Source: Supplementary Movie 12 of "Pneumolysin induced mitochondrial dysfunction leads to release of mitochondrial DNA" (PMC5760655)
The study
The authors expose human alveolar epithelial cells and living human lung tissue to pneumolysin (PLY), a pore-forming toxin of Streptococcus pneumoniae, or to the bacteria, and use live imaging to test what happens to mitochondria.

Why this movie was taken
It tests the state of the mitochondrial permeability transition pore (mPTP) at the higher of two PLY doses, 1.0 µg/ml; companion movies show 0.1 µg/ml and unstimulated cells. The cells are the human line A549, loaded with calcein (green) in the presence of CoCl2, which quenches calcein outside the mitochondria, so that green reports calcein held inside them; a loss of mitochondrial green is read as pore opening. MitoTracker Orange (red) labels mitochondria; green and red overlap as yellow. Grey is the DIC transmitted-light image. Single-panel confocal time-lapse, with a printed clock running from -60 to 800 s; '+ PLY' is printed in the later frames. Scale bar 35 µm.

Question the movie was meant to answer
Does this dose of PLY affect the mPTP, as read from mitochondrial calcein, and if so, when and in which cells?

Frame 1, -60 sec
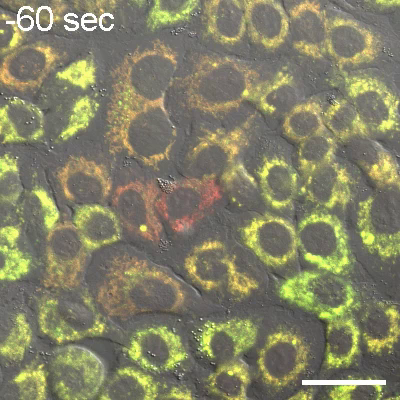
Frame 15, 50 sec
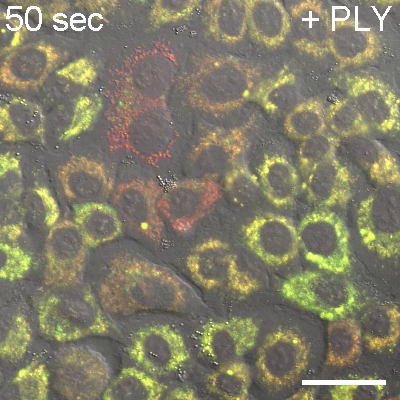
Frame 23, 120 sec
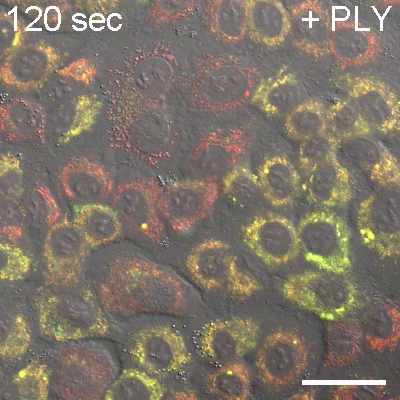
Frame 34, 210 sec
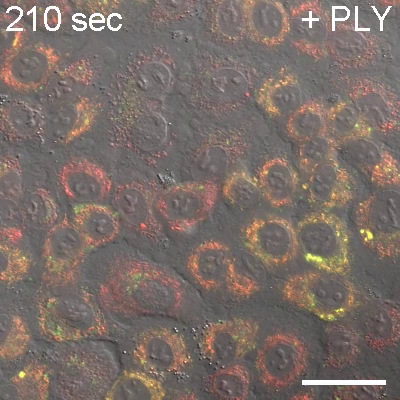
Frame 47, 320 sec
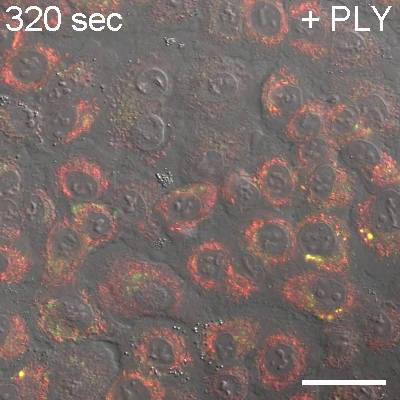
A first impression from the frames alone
One isolated round body loses calcein and then MitoTracker in two separate steps. The body is strongly double-labelled in a cell whose own network has little calcein. It holds calcein to about 150 s, becomes MitoTracker-only around 180-210 s, then fades and disperses between about 280 and 320 s. If it is a giant or spheroid mitochondrion, it shows the two-step sequence in one organelle, with a gap of about two minutes and a delay relative to the network around it. That would mean permeabilisation has an organelle-level threshold as well as a cell-level one. It could instead be a mitochondria-rich vesicle, an engulfed fragment or debris on the cell.

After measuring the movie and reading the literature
Bright body goes dark in two steps
In one toxin-treated lung cell, a single round body about 3 µm across loses its green dye and about two minutes later its red dye, but the rest of the same cell goes through the same two steps about a minute earlier, so the order belongs to the cell and only the extra delay, firm in this one body, could belong to the body.

What cannot be tested here comes first: no organelle marker, z-stack, unclipped data or pore blocker is available, so what the body is, whether it has a threshold, and whether the pore is involved are all untested.

The observation itself stands, for one body. In the left of two calcein-poor central cells sits a round body, about 3 µm across, bright in both dyes before toxin arrives and the most isolated such spot in the field. Its green is flat until about 80 s and reaches half at 160 s; its red holds until about 210 s, reaches half at 270-290 s and has mostly faded by 350 s. Bleaching, duplicated frames and the small focus shift at toxin addition do not explain this.

The interpretation is only partly supported. The rest of the same cell does the same thing earlier: green half at 110-120 s and red half at 200-220 s in four of four masks. So the two-step order belongs to the cell. A second isolated body, in a cell that opened earlier, also loses green (110 s) before red (150-160 s), like its host (80 s, 130-150 s). Two of two bodies follow their host's order.

The delay is the interesting remainder. For the first body it is 40-50 s in green and 50-90 s in red. The display ceiling hides early loss, but a simulated clipped spot following the network would have to be more than 20 times over the ceiling to give the green lag, while spot area suggests about 1.2 times. The delay is probably real in this one body. It does not generalise: of 21 compact spots, green loss is later than the surroundings in 8, equal in 10 and earlier in 3, and at the lower dose spots are late, equal or early. For the second body the delay is 30 s against its network but zero against its immediate ring, which includes a later neighbour.

A thick, dye-rich body may simply empty or be quenched later (inference), and cobalt entry without pore opening is known for another agent. A vesicle or autolysosome is not excluded. Bright round MitoTracker bodies occur in A549 infected with toxin-deficient bacteria, and ours is present before toxin, so the toxin does not make it.

The paper plots only a field average (Fig. 3E). The nearest opened work already shows single mitochondria of one cell opening at different doses. I rate this a real single event of a known kind.

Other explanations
1. True organelle-level threshold: 20%. For: body 1's delay survives 4 of 4 masks and the clipping simulation. Against: only body 1 is firm; body 2 is +30 s against its host network but 0 s against its immediate ring, which includes a later-opening neighbour; only 8 of 21 spots are later; at 0.1 µg/ml compact spots are late (134,251), equal (172,231) or early (284,355).
2. Non-mitochondrial membrane-bound body (autolysosome, lamellar body, engulfed fragment): 15%. For: roundness, isolation, far more calcein than its cell's network, delay in both dyes. Against: same dye order as the network, with a similar gap. DIC cannot decide.
3. Display artefact or focus shift alone: 5%. Against: timing of the focus shift and the failed clipping simulation.
Cutting across all: cobalt entry quenching calcein instead of pore opening, shown for A23187 in PMC5487341. A dye-rich body would need more cobalt and so look late. Not excluded: the terms cyclosporin and CsA returned no passage on a pore-blocker control in the source paper.

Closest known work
Nearest opened: PMC11701880 (passages): ferutinin causes sudden complete TMRM loss in single mitochondria, counted as the unit of mPTP opening; mitochondria of one cell open at different doses and mass markers outlast the potential. Same: organelle-level asynchrony and order of marker loss. Differs: other stimulus, cells and potential dye; no large round body, no calcein/cobalt order. What is left as new is one large body losing calcein then MitoTracker 40-50 s behind its own cell.
PMC5760655 (source; opened): population calcein loss only.
PMC5762872 (passages): uncoupled mitochondria become spheroids within minutes; our body is round before toxin.
PMC5487341 (passages): calcein loss by cobalt entry without pore opening (cardiomyocytes, A23187).
PMC3950152 (passages): all-or-nothing depolarisation per hepatocyte, a cell-level threshold.
PMC4247758, PMC4332965 (search openings only, not opened): spheroid versus autophagosome dispute.

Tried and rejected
My first own-cell mask included part of a greener neighbour; replaced in a check, which moved the network green half-loss from 120 to 110 s and strengthened the case against clipping as sole cause. Clipping alone: rejected for body 1 by simulation. Focus shift: rejected on timing. Bleaching: rejected from the control. Sharp red drop at 340-350 s: not called a burst, because colour-block coding changes there. DIC test for a vesicle: inconclusive. General rule that compact spots are late: rejected, 8 later, 10 equal, 3 earlier of 21; rings can include neighbours, which blurs this test, and an earlier comparison of 12 spots with wider surroundings was mixed in the same way. Similar bodies in Movies 13 and 14: none comparably isolated.

